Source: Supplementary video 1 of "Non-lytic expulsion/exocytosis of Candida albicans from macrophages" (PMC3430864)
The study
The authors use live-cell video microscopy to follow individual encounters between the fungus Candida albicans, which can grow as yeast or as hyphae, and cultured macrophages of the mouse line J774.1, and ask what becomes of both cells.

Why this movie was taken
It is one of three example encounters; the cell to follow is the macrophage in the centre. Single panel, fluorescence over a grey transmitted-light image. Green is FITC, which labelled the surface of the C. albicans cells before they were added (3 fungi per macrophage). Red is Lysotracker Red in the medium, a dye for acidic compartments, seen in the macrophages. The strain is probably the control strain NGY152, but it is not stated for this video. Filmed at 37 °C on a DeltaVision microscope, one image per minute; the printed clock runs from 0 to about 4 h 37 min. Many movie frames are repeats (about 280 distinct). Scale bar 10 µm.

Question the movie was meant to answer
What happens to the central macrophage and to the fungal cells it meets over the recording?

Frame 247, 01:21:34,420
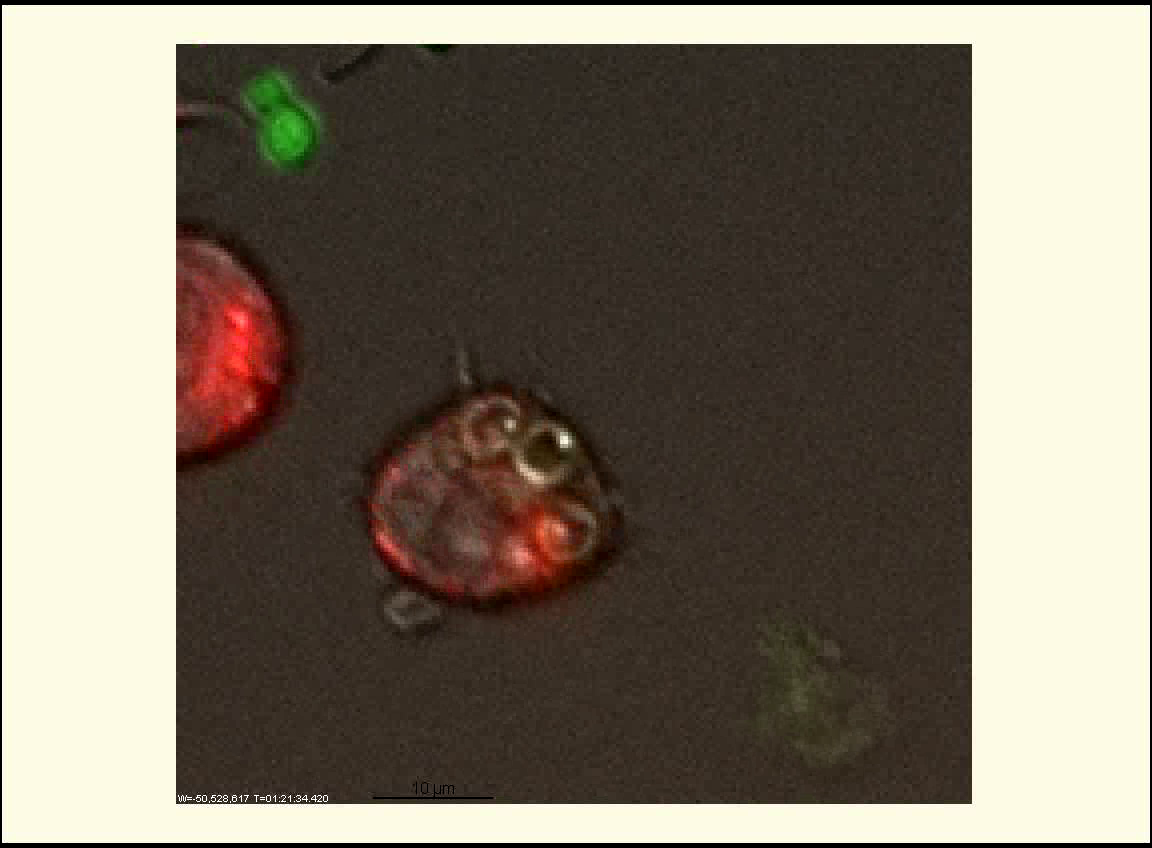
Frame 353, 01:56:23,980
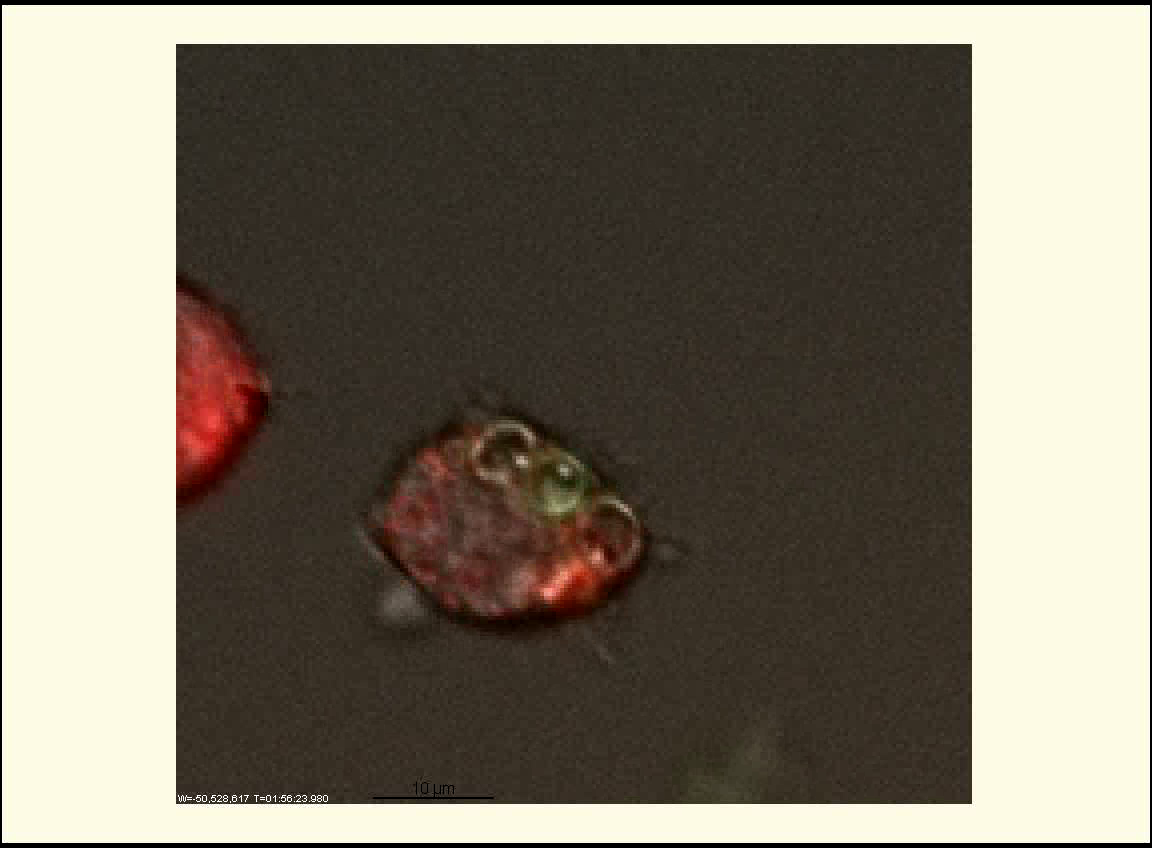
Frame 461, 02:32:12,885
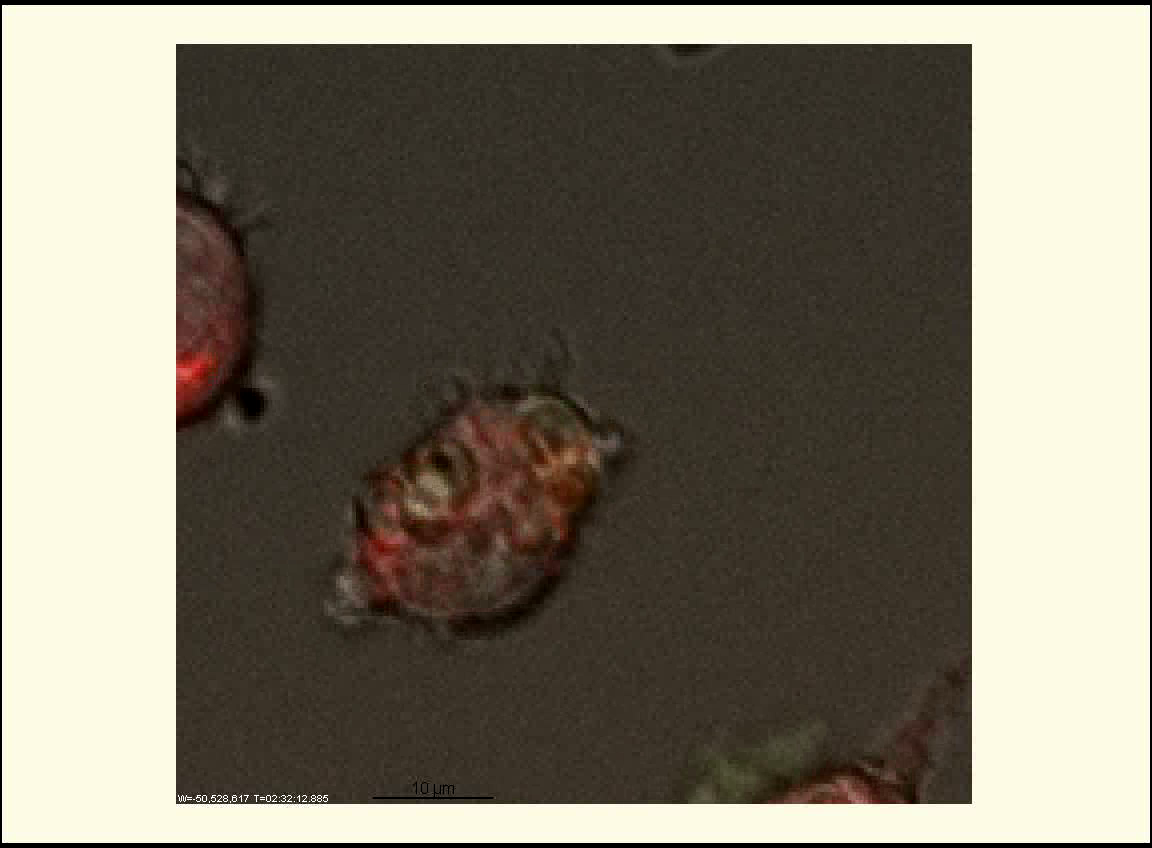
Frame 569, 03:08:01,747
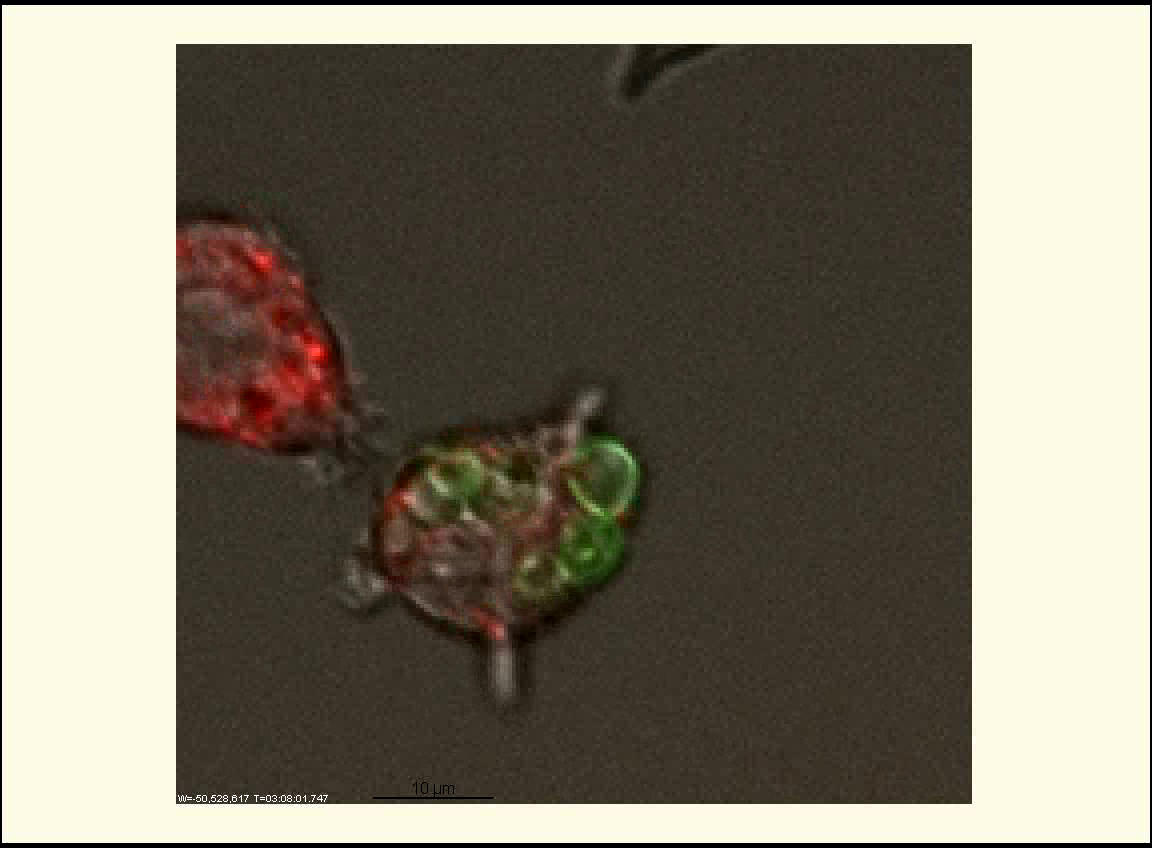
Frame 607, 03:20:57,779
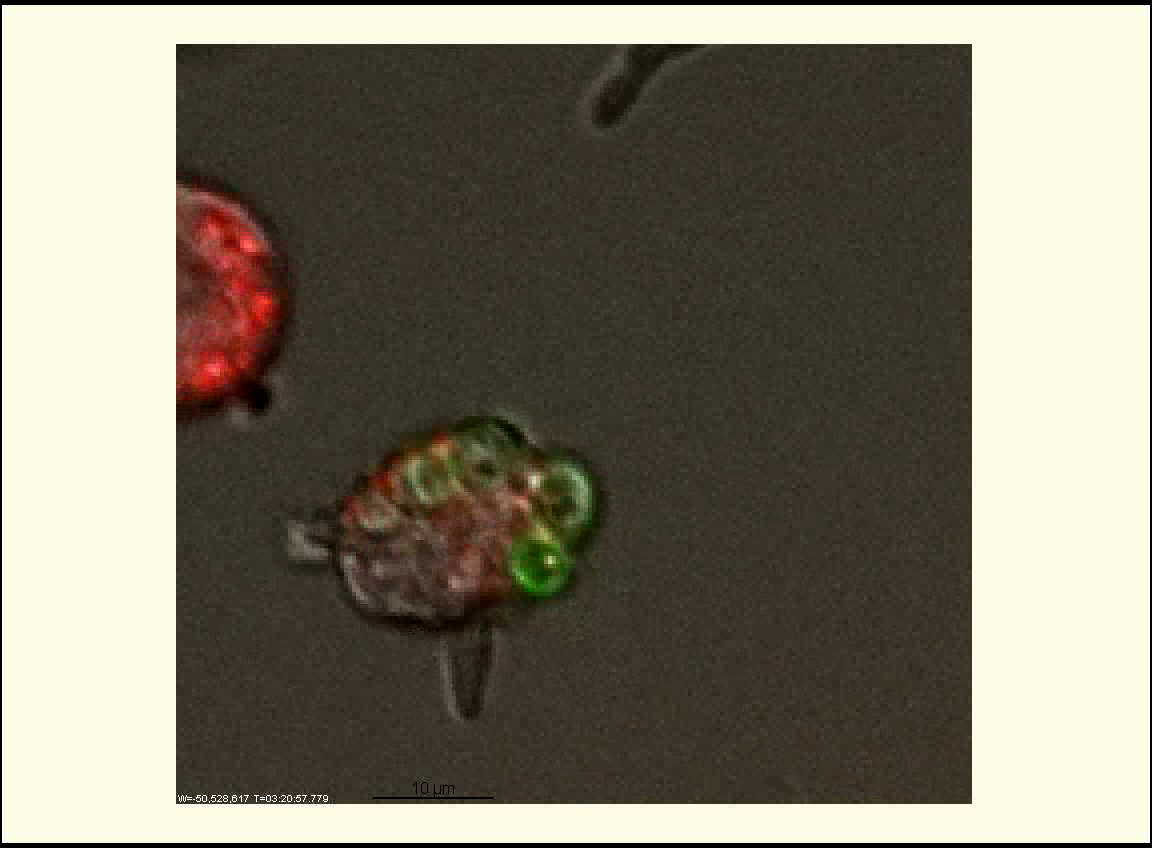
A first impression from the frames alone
A rod-like projection may be present at the later hyphal exit site about 50 minutes before the notes first record a rod. Seen: sampled frames show a short pale or dark spike at this pole at about 111, 119 and 127 min (frames 336, 360, 384). A dark bar or stub beside the sphere follows at about 142-158 min (frames 431, 455, 479). The unmistakable filament later leaves from the same pole (frames 599-701). Most of this cell's other spikes appear and vanish between sampled frames. Inference: if this is one object, a hypha may have reached the host margin about when the middle phagosome flashed (116-119 min). Germination would then come before the synchronous flashes and the two-hour delay would shrink. A retraction fibre or several unrelated filopodia at a sticky rear are the main alternatives.

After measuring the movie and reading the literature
Early spikes do not prove early fungal exit
In one filmed macrophage, projections seen at 107 to 135 minutes near the place where a fungal filament later leaves are narrower and change form, so they do not show that the fungus reached the cell edge 50 minutes early, although no label was available to rule it out.

No wall label, membrane label, depth stack or second movie exists, so what the early projections are made of cannot be tested. The evidence is one pole of one macrophage.

The question is whether small spikes at this pole from about 111 min are the first sight of the hypha that later leaves there. If so, the fungus germinated before its phagosomes flashed. The movie keeps every one-minute image, so the pole could be followed closely.

The reader saw real structures. From 107 to 135 min a projection is present in 28 of 30 images, but its form changes: a bright tab, a thin fin along the margin, a second tab, then a straight tangential line. No clear rod is seen in 3 of 3 images at 137-139 min. A bar appears beside the attached sphere at 141 min and dwindles to a dot by 149 min. No clear rod is seen in the next 6 of 6 images. A knob of full width is present at 159 min and a definite rod at 171 min.

Width favours two kinds of object, but only modestly. All 9 measurable early tabs are 1.3-1.9 µm wide. All 7 knobs and rods from 159 min are 2.2-2.5 µm, and all 12 certain filament profiles are 2.0-3.3 µm. Three early fin and line profiles read 2.7-3.5 µm, probably because they lie against the cell edge.

Three results go against my reading. The pole is almost always occupied. The certain filament is also hidden for minutes, so gaps prove little. At the bottom of the cell, a spike 1.4-1.6 µm wide came shortly before a full-width rod at the same place. A thin projection can thus precede a filament.

My inference, at about 70%, is that the projections at 107-135 min are changing host membrane tabs, flaps or fibres. A hypha at the margin at 107-119 min keeps about 13%. The bar and dot at 141-149 min are close to filament width and stay beside the sphere; they may be a first touch by the tip, 20-30 min before the definite rod.

The filament's length suggests growth began well before exit: about 7-8 µm was visible at 193 min and 11.4 µm at rupture. Its base was hidden and its rate changed, so germination cannot be dated. Whether it preceded the flashes stays open; the spikes do not settle it.

The source paper gives no timing, and its two figures show other encounters. The nearest study follows the same strain and cell line; slower growth inside macrophages is also published. Nothing established here is new.

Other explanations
1. One hypha at the margin from 107-111 min (the reader's inference), about 13%. For: occupied in 28 of 30 images; widest tabs reach 1.9 µm; thin spikes preceded the bottom rod; certain filaments also vanish for minutes. Against: 9 of 9 tabs narrower than every certain filament; form and position change.

2. Hyphal tip first at the margin at 141-149 min, then hidden, about 45% for this later window only (compatible with the main explanation). For: 9 of 9 images occupied; dots 1.8-1.9 µm, close to the filament; stays beside the sphere, where the full-width knob sits later. Against: bar 1.5-1.9 µm, shrinks from 5 to 2 µm in minutes, no clear rod in the next 6 images.

3. Filament tenting the membrane at 129-135 min, about 10%. For: straight, 5-8 µm. Against: tangential bright edge, no clear rod at 137-139 min. Width is not decisive (1.8, 1.9 and one contaminated 3.2 µm).

4. Overall focus or display artefact, under 5%. Sharpness is similar in gaps and occupied windows. Local tilt is not excluded.

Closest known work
Nearest: PMC4324242 (passages opened). Same strain as in the source Methods, J774.1 cells, FITC and Lysotracker at one image per minute, following hyphae inside phagosomes; growth inside equals growth outside over 80 min. Differs: no early spikes or exit site in the passages read. Nothing established is left as new; only the undecided bar and stub at 141-149 min in one cell.

- PMC3430864 (source, opened): same movie, no timing or projections.
- PMC8053999 (passages opened): internalised hyphae grow more slowly; agrees with the slow apparent lengthening here.
- PMC11482207 (passages opened): tips in phagosomes stop elongating and swell; resembles frames 685-691 by eye only.
- PMC6134096 (passages opened): hyphae distend and damage the phagosome; no exit timing in the passages read.
- PMC3305454 (passages opened): uptake of hyphae by macrophages in any orientation; nothing on early exit spikes in the passages read.
- PMC10585809 (abstract opening only): macrophage filopodia as dynamic protrusions.

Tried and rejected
- Automatic protrusion map. Merged the sphere with projections and split the cell in mid-movie; not used for lengths.
- Half-maximum width. A certain filament in bright contrast gave only 0.9 µm (frame 697), as narrow as the early tabs; not used as evidence.
- By-eye zero crossings. Gave a larger early-late difference than the numerical repeat; replaced. Axes for frames 385 and 569 missed their objects and were redone.
- Failed axes in a check. Frames 331, 397 and 457 gave no closed profile; frame 433 passed in 1 of 6 jitters; 437 had almost no contrast.
- Gaps as refutation. Rejected as a sole test because the certain filament has gaps too.
- Dating germination by back-extrapolation. A constant 0.3 µm/min gives about 188 min, contradicted by the rod at 171-193 min; the slow bound gives before about 125 min if constant. The rate changed, so no date is fixed. The slow bound does not count against the reader.

